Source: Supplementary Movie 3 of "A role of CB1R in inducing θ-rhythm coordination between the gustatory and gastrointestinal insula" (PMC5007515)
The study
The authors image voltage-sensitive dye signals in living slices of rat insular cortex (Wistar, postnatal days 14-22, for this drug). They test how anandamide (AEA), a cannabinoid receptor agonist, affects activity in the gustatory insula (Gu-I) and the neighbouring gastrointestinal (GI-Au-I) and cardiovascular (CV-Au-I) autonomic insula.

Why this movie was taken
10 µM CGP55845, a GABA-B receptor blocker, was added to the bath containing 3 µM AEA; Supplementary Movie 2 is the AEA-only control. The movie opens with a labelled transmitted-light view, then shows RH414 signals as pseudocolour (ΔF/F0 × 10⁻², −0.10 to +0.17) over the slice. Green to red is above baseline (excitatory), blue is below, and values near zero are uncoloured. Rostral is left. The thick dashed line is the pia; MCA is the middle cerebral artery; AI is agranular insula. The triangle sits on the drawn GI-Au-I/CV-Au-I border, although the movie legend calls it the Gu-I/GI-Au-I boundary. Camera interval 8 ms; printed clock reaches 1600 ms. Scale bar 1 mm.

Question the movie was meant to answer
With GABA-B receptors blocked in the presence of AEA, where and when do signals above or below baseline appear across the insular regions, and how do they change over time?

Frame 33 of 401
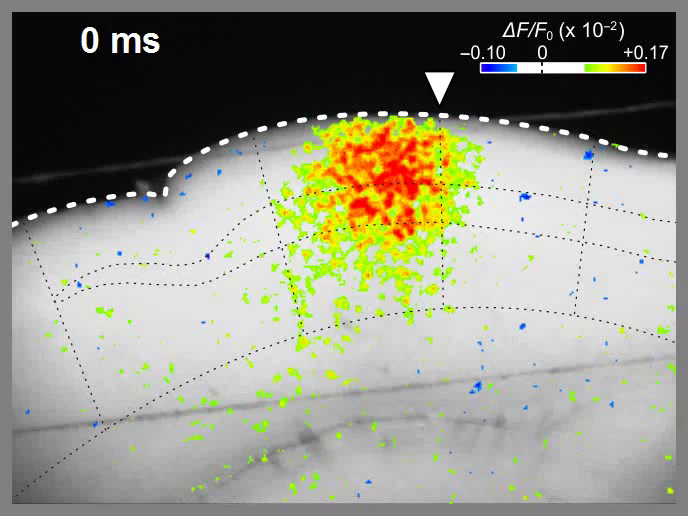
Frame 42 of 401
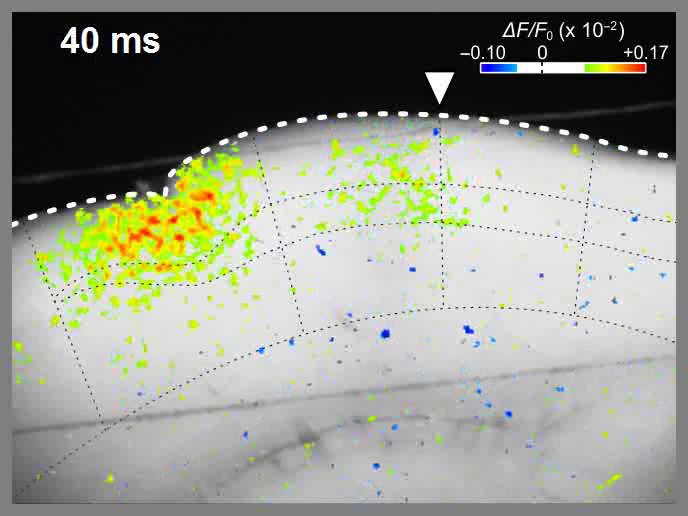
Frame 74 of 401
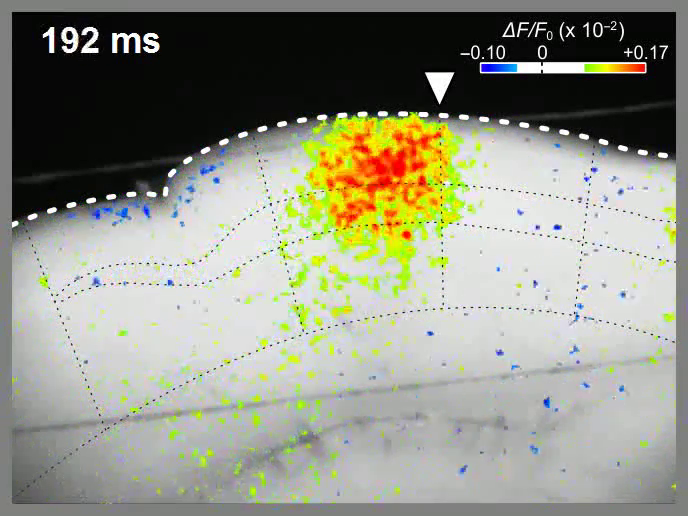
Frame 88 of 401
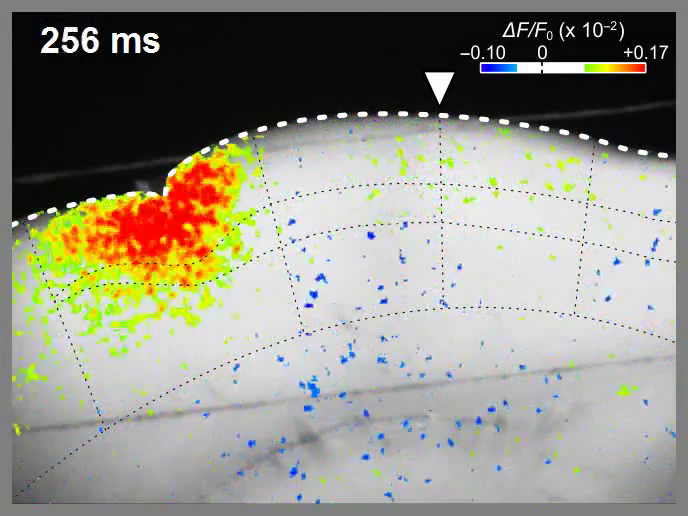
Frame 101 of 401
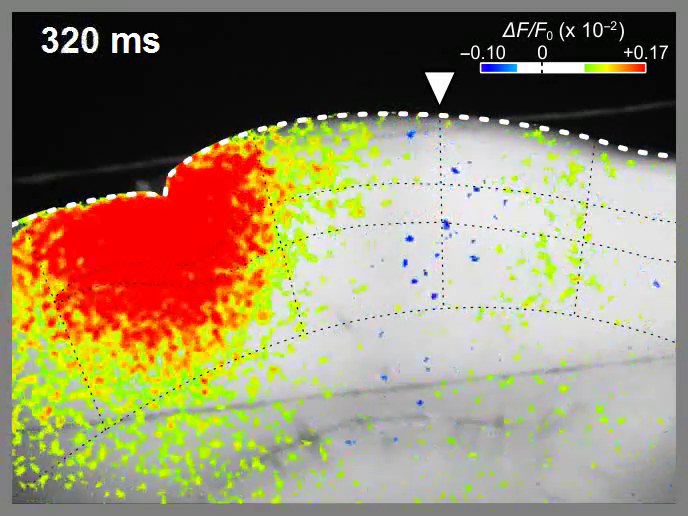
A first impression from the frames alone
Transfer between the areas is asymmetric: slow continuous front from Gu-I to GI-Au-I, apparent jump the other way. Seen: each GI-Au-I response grows out of Gu-I as an unbroken, mainly superficial front (144, 320-352, 912, 1112, 1312, 1520 ms). Gu-I instead reappears around the MCA while a separate GI-Au-I remnant is still fading and the cortex between them is near baseline (40-48, 1216, 1416 ms). The earlier notes put the front at about 20-27 mm/s, beginning about 80 ms after Gu-I onset. Established: cortical axons conduct much faster than this, so a relay of synaptically recruited cells is likelier. Inference: the other direction uses long-range axons, a shared drive, or no transfer at all. The gap could also hold depolarization below the display threshold.

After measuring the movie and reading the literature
Brain-slice wave travels one way, then restarts
In one rat brain slice treated with a cannabinoid, each wave of activity starts in the taste area and spreads slowly into the gut-sensing area, and the next wave starts afresh in the taste area with no visible wave coming back, as the authors already reported.

The asymmetry is real in this slice, but it is the paper's own conclusion. The cause could not be tested in the movies: none contains a cut, and the proposed superficial-only or deep-only cuts were not made.

I decoded the pseudocolour in all three movies and aligned cycles to the printed clock. With GABA-B receptors blocked, Gu-I fires every 199 ms. Rostral GI-Au-I follows by 76-86 ms and caudal GI-Au-I by about 100 ms, in 8 of 8 cycles. The front crosses GI-Au-I at about 28 mm/s, a rough figure over 0.84 mm. At the border the signal starts rising with Gu-I and ramps, so the front is less uniform than the stills suggest.

The return looks as the first reader said. Gu-I restarts while caudal GI-Au-I is still falling, and in 8 of 8 cycles the L2/3 corridor has a quiet spot throughout the 32 ms before. A returning wave should raise the border before caudal Gu-I. In L2/3 the border rose after it in 8 of 8 cycles, and in 8 of 8 in the AEA recording, which is shown twice with different baselines as Movies 1 and 2. The estimated hidden signal at the border is about 0.01×10⁻², against a display threshold of 0.07.

Some measurements are less tidy. In Movie 1 the corridor is no longer quiet once Gu-I has restarted. In L5 the order holds in 8 of 8 main-movie cycles, but not in all cycles of the AEA recording. In Movie 2, caudal Gu-I leads its core by less than a frame.

The paper supplies the unthresholded data that the first reader asked for. Fig. 2a shows the border near zero as Gu-I starts to rise, and the L3 line profile has only forward streaks. The text says that propagation from GI-Au-I to Gu-I was "never observed". After a full-depth border cut Gu-I keeps 5-6 Hz and GI-Au-I runs near 3 Hz. Blocking glutamate receptors abolishes the rhythm, consistent with, but not proof of, the relay idea.

Of the three readings offered for the return, "no transfer" is best supported, at about 85%. A weak modulating return stays open: after the cut Gu-I is less regular and coherence is still 0.79, and the authors allow long-range inhibition. The baseline method would hide steady depolarization.

Superficial waves of similar speed are known in cingulate slices. What I add is a rough speed and a count of order, not a new finding.

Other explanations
1. Reverse wave below the display threshold: about 4%. Wrong order in L2/3 in 8 of 8 cycles and near-zero border estimate. L5 in the AEA recording is less decisive.
2. Long-range excitatory axons from GI-Au-I trigger each Gu-I burst without lighting the border: about 6%. Dye imaging of the border cannot exclude this. Against it, Gu-I keeps 5-6 Hz after the cut and still oscillates, though weakly and irregularly, in slices with little GI-Au-I. The authors allow a possible long-range GABAergic feedback.
3. Shared drive with a fixed lag: about 5%. The cut gives the two areas different frequencies, though residual coherence is 0.79.
4. Display artefact: not the cause of the direction, which the unthresholded figures reproduce, but the width and length of the quiet gap depend on the baseline (Movie 1 loses it after onset).

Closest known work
PMC5007515 (source, opened): nearest, the same finding in the same recording, plus the border cut. Left over as mine: a rough front speed and the per-cycle order count, neither a new finding.
PMC4773155 (opened, keyword passages): L2/3 discharges in bicuculline-treated mouse cingulate slices at 43.0 mm/s, 25.9 mm/s ventrally; similar speed, but evoked and in another area.
PMC10935845 (opened, keyword passages): caffeine-induced 8-10 Hz oscillation in rat oral somatosensory cortex with an upper-layer oscillator that sends signals along the layers; its reference list names a "to-and-fro" insular gustatory/oral somatosensory paper that I did not read.
PMC4717328 (keyword opening returned only a reference entry; otherwise abstract).
PMC6621365 (Saito 2012): not open, not read.

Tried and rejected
Frame-differencing time base: added 2-3 spurious frames and a false 208 ms interval; replaced by the clock mapping.
Scale of 110 px/mm: wrong, corrected to 164.
Averaged corridor profile as the only test of the gap: replaced by per-cycle counts, which showed that Movie 1 loses the gap after Gu-I onset.
Rostral spread inside Gu-I in Movie 2: not kept, because the same recording with another baseline does not show it consistently.
Cycle-to-cycle jitter to separate trigger from pacemaker: not pursued; 8 cycles, SD about 3 ms at 8 ms sampling.

